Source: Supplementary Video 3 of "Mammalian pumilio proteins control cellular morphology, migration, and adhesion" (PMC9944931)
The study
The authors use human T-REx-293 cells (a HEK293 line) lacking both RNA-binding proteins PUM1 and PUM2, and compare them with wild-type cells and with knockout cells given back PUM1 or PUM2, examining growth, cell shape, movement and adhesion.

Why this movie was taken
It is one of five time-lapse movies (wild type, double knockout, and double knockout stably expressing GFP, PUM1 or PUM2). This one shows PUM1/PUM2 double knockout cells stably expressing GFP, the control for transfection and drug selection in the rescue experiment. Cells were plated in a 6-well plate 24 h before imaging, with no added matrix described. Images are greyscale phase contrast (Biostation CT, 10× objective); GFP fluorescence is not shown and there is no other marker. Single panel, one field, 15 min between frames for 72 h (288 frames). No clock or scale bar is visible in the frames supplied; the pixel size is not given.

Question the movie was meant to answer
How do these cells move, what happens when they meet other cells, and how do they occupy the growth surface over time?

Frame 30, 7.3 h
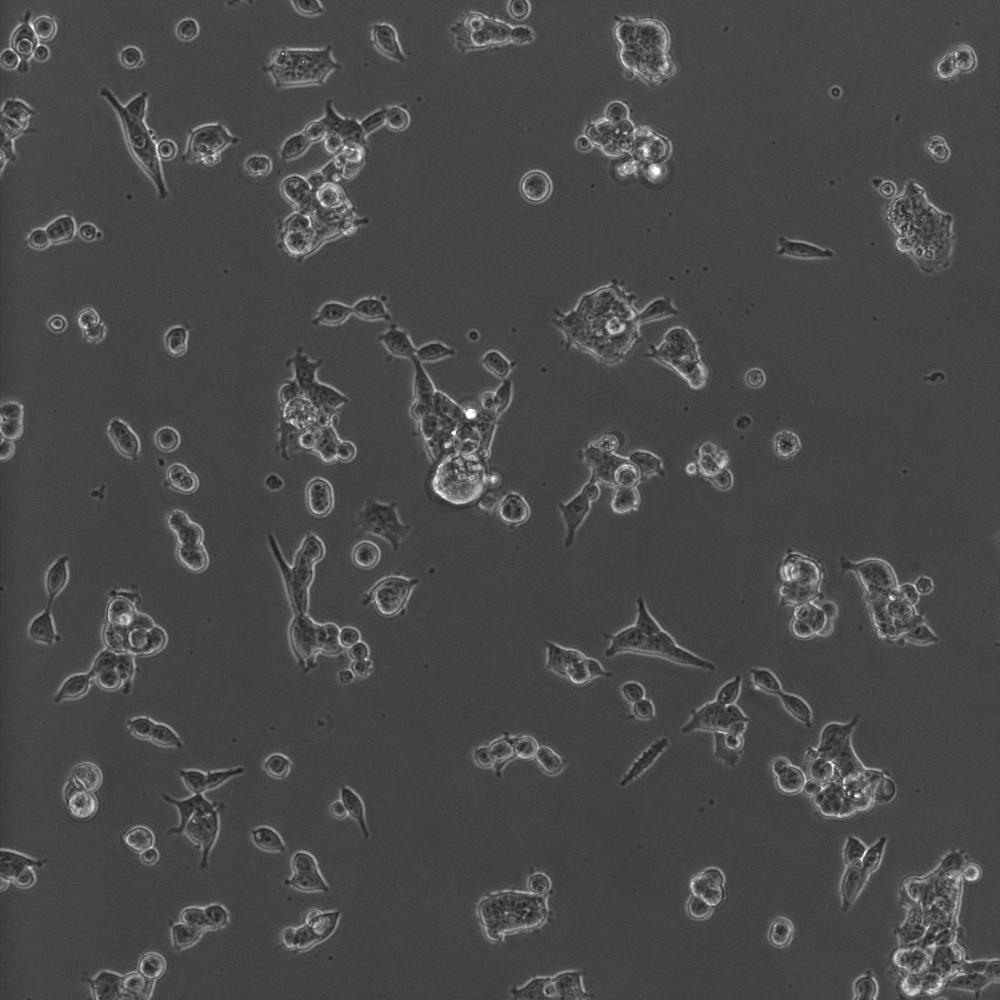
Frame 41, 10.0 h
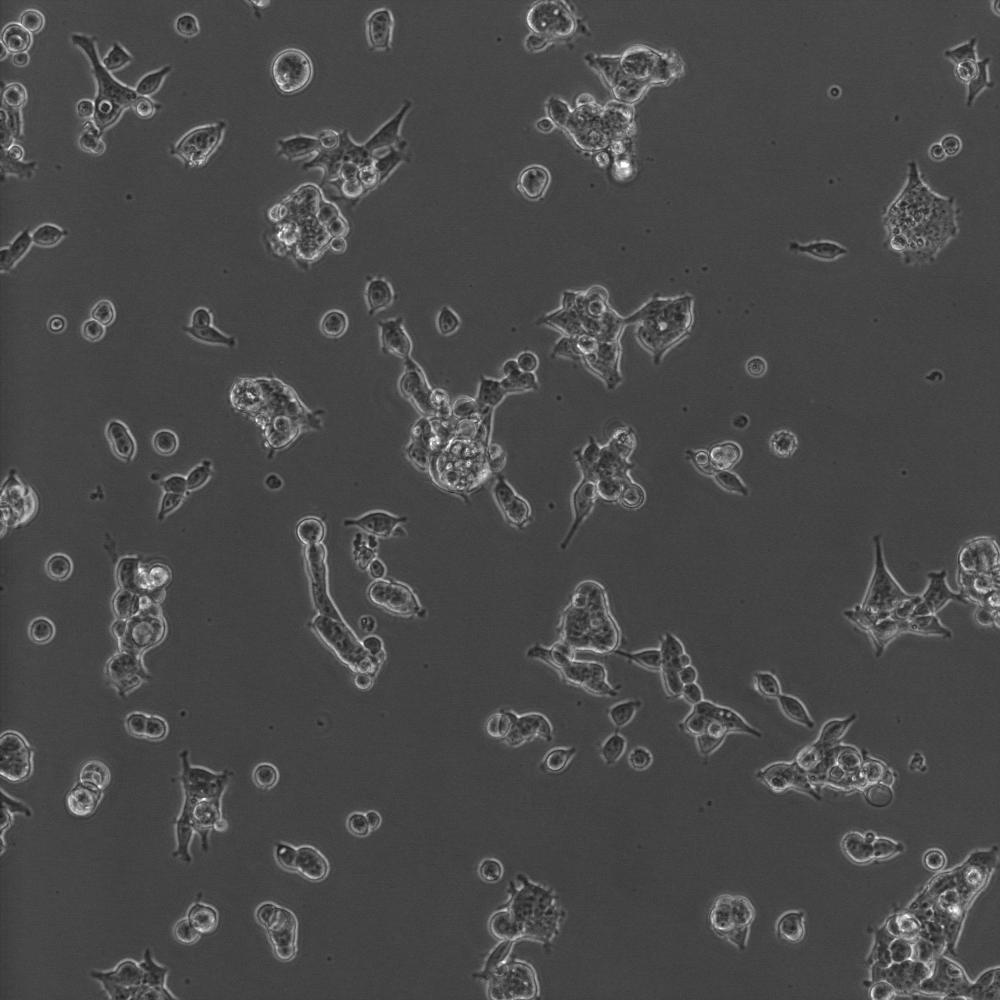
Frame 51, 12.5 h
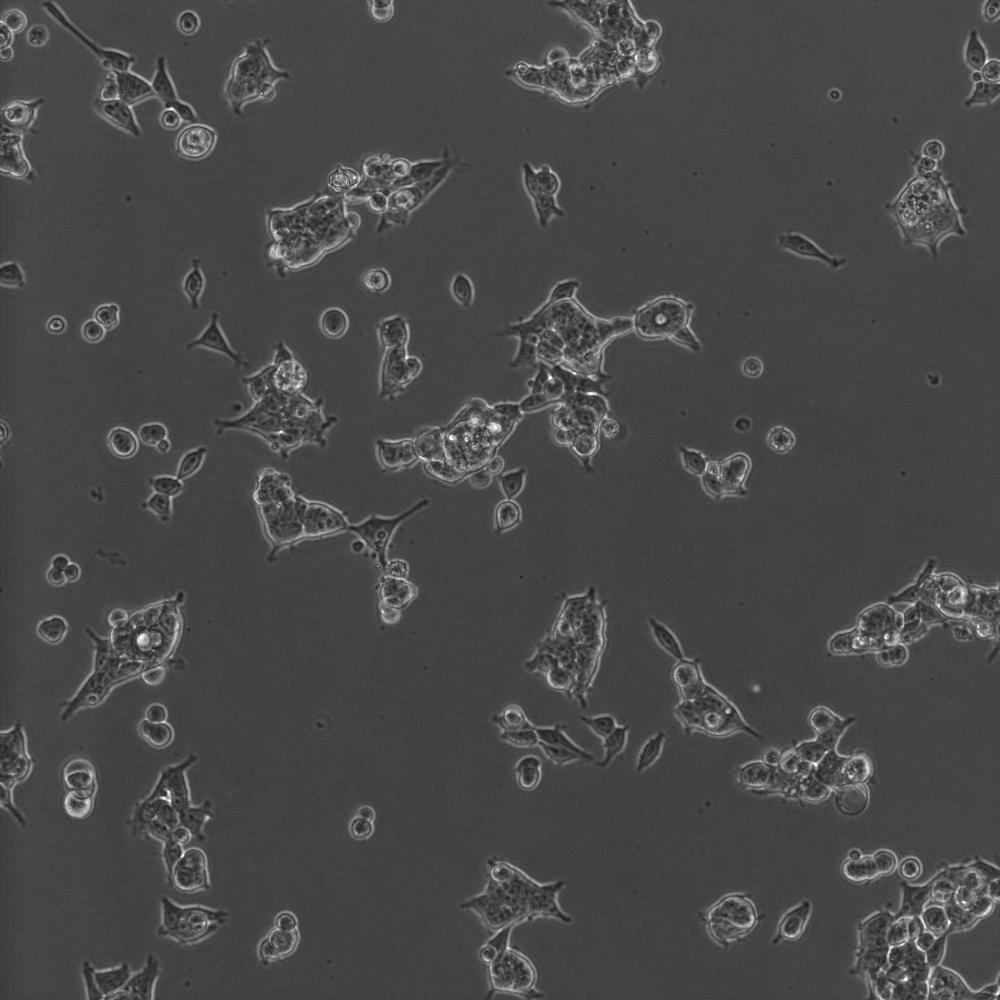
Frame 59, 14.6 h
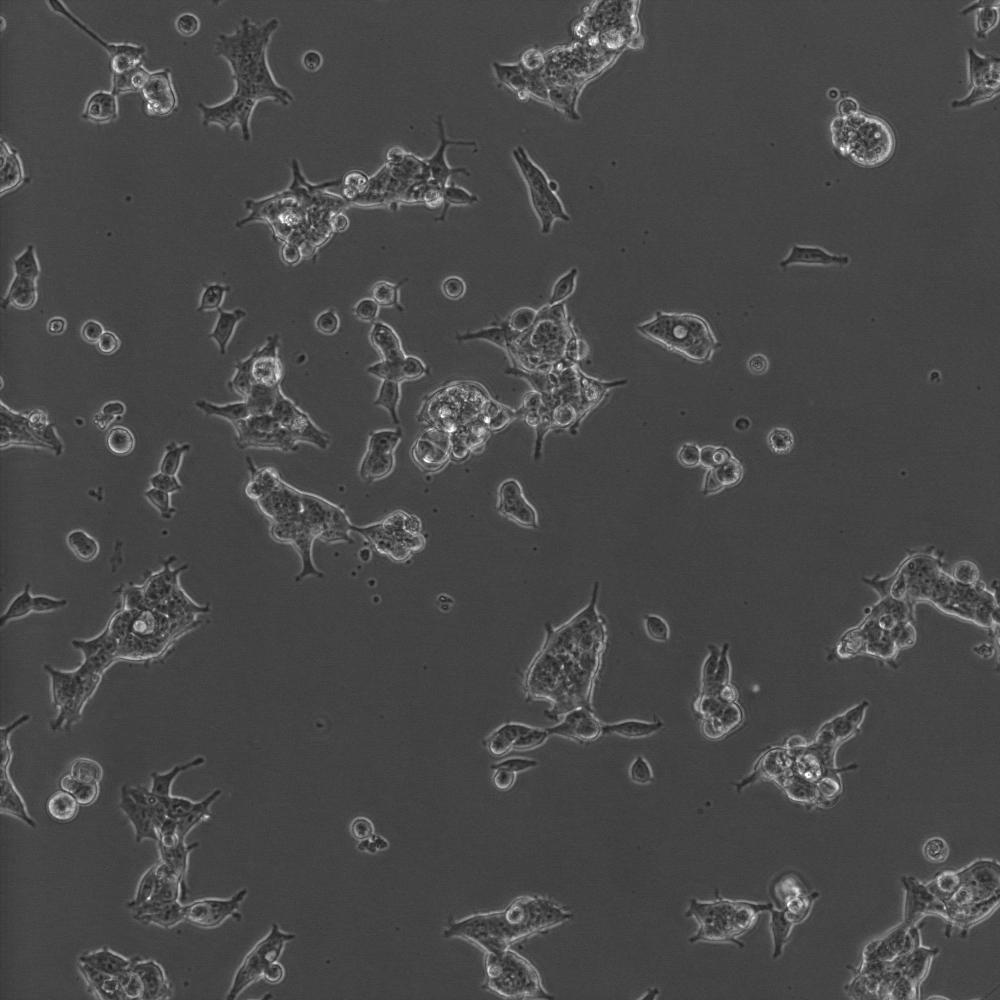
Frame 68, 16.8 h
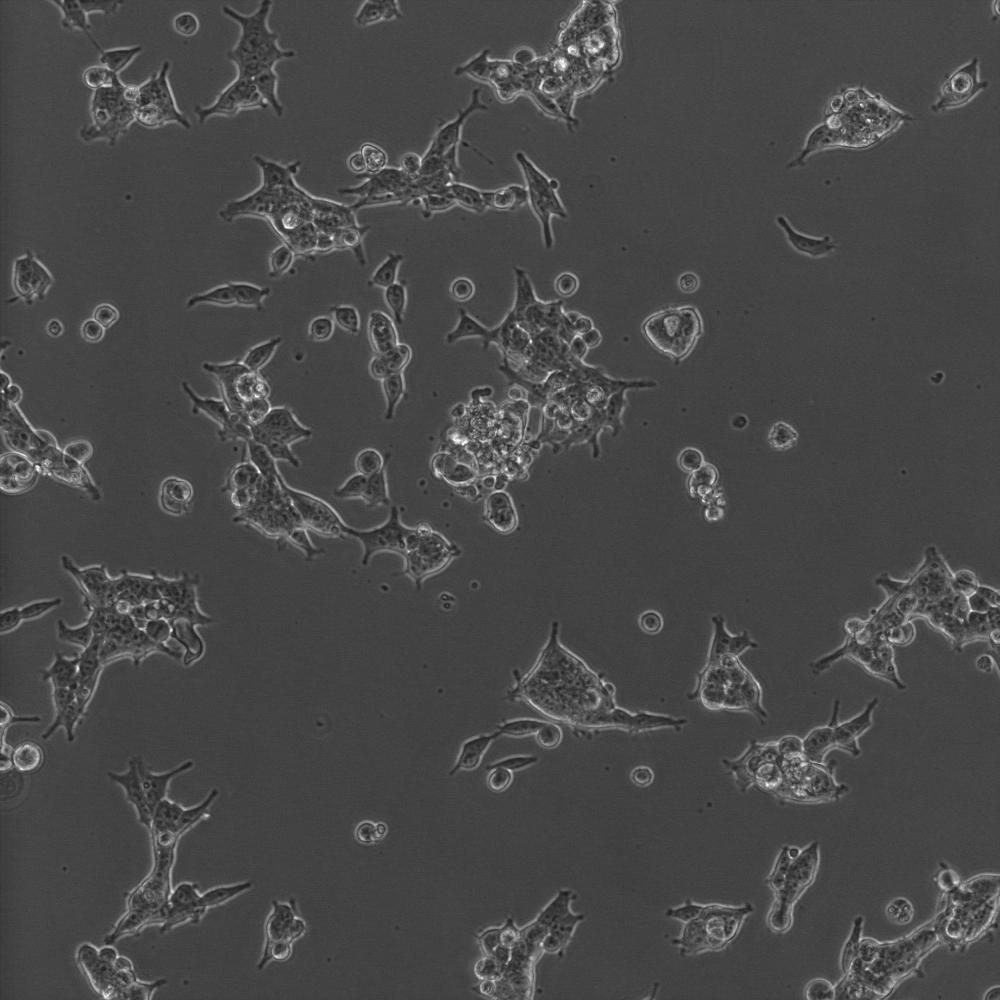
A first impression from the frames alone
Prolonged rounding ends in three-way cleavage that draws back together. Seen, per the frame-by-frame notes: four cells stay spherical for about 2.5–4 h, become three-lobed at 9.3, 11.8, 12.0 and 34.1–34.4 h, then wholly or partly reunite, while several equal divisions follow rounding of only 0.5–1.5 h. Established: long mitosis and multipolar division often accompany extra centrosomes or chromosome-capture errors, and failed cytokinesis makes multinucleated cells. Inference: this loop could feed the unusually large flat cells. It also lowers effective proliferation without lowering cell-cycle entry. The notes state that lobed cleavages occur in the other lines, so PUM dependence is open.

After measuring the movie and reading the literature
Some cells split in three, then rejoin
Four of four loose knockout cells stayed round for about 2.5–4 hours, split into three lobes and drew back together, later showing one body (one cell) or two bodies (three cells); similar three-way splits occur in normal and rescued cells, and drawing together is also common after ordinary two-way splits.

What cannot be tested comes first: no movie has a DNA, spindle or membrane marker, so cytokinesis failure is inferred.

The reported shape changes are real in 4 of 4 cells. Each was one isolated sphere for 2.5–4.0 h, became three near-equal lobes for one to three frames, and returned to one outline. The ends differ: one cell stayed a single spread body for about 10 h, three later showed two bodies, and none showed three. In one cell a three-armed dark figure appears 45 min before cleavage, as a tripolar metaphase would look. In another the lobed area fits three spheres cut from one (1.42 against 1.44). Tripolar mitosis with incomplete cytokinesis is the best reading.

Comparison narrows the claim. I shuffled 421 free round-cell episodes from five movies and scored them without labels, though I knew the four targets. Two-way divisions rounded for a median of 1.75 h, and 10 of 34 for at least 2.5 h, so the contrast with 'brief' equal divisions is weaker than stated. The four are longer (p=0.026), but they were reported for being long, and three trilobed cells in other lines are not longer (p=0.58). Drawing back together is not special either: 13 of 30 two-way pairs returned to a smooth outline, and two examples later came apart. Loose daughters can pack into one ball without fusing. The missing third body is better evidence than reunion, but small daughters can hide against each other.

Three-lobed cleavage also occurs in wild type (1), plain knockout (1), PUM1 (1) and PUM2 (2) movies, against 49 two-way cleavages; here it is 4 against 6. Null against PUM-expressing lines gives 5:15 and 4:40, p=0.12, and the sister knockout field is only 1:9. PUM dependence is unproven. None of the four was followed into a large flat cell, and an effect on proliferation cannot be measured.

The source paper does not score division in the text searched or in Figs 1 and 4, the latter showing this experiment. The nearest paper opened describes spontaneous tripolar mitosis with cytokinesis failure and polyploid progeny in MCF10A; another describes poorly attached cells whose lobes later separate or merge. What remains new is small: an unlabelled instance in 293 cells, and the question whether weak mitotic adhesion raises division failure.

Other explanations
1. Three-way division with daughters only repacking on a poorly gripped surface, abscission delayed, no fusion. For: 13/30 two-way pairs reunite in outline; 106 and 287 re-separate. Against: 0 of 4 later show three bodies; A stays single for about 10 h. About 20–25% for B, C and D, less for A; two small daughters lying together could pass for one body.
2. Interphase blebbing or cell death. For: one multi-lobed cell in this movie breaks up. Against: 4 of 4 have smooth near-equal lobes and survive while followed. About 3%.
3. Separate cells that met. Against: each was one isolated sphere in the frame before. Under 2%.
4. PUM loss raises the rate. For: PUM-null 5 trilobed : 15 two-way against 4:40 in PUM-expressing lines. Against: p=0.12; the null excess comes from this movie (4:6), the sister PDKO movie is 1:9. Main against the rest p=0.027, but this movie was chosen because of the events. About 10%.
5. GFP-clone, selection or culture state. Not testable with one field per line.

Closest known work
Nearest: PMC13325660 (passages read). Spontaneous tripolar mitosis in MCF10A, about 1–2% of cells, with survival and polyploid progeny attributed to cytokinesis failure during or after it. Same: spontaneous three-way division then failed separation. Differs: DNA-labelled MCF10A with sequencing. Left as new: only an unlabelled instance in PUM-null 293 cells.
PMC3741384 (passages read): unattached cells stall in cytokinesis as bi- and multilobular cells; on reattachment most complete division, about 19% against 9% become binucleate. Same: loose cells whose lobes later separate or merge. Differs: suspension culture, lobes from successive divisions.
PMC6721694 (passages read): heat-induced multipolar division, cytokinesis failure and cell fusion by time-lapse. Same kinds of event, different trigger.
PMC12121739 (passages read): Myo10 loss weakens retraction-fibre adhesion and raises multipolar spindles in HeLa. A mechanism lead only.
PMC4947167 and PMC6677556 (search abstracts only): NORAD, PUM and genome stability; instability there follows PUM hyperactivity, not loss.

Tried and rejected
Automatic lobe detection by solidity: it gave no lobed frames for B and D and only late ones for C, so lobe number was scored by eye. Automatic rounding duration: kept with caution; it includes interphase rounding and 21 of 55 two-way starts were not seen. Link between long rounding and three lobes in other lines: not found (p=0.58, n=3). Multi-lobed exits in WT (25, 284) and PUM1 (200), irregular, and 420 and 184 (unclear): left out of the trilobed count; including the first three would give 7 in PUM-expressing lines and weaken the PUM comparison further. Cells in clusters and after 40 h were not scored.

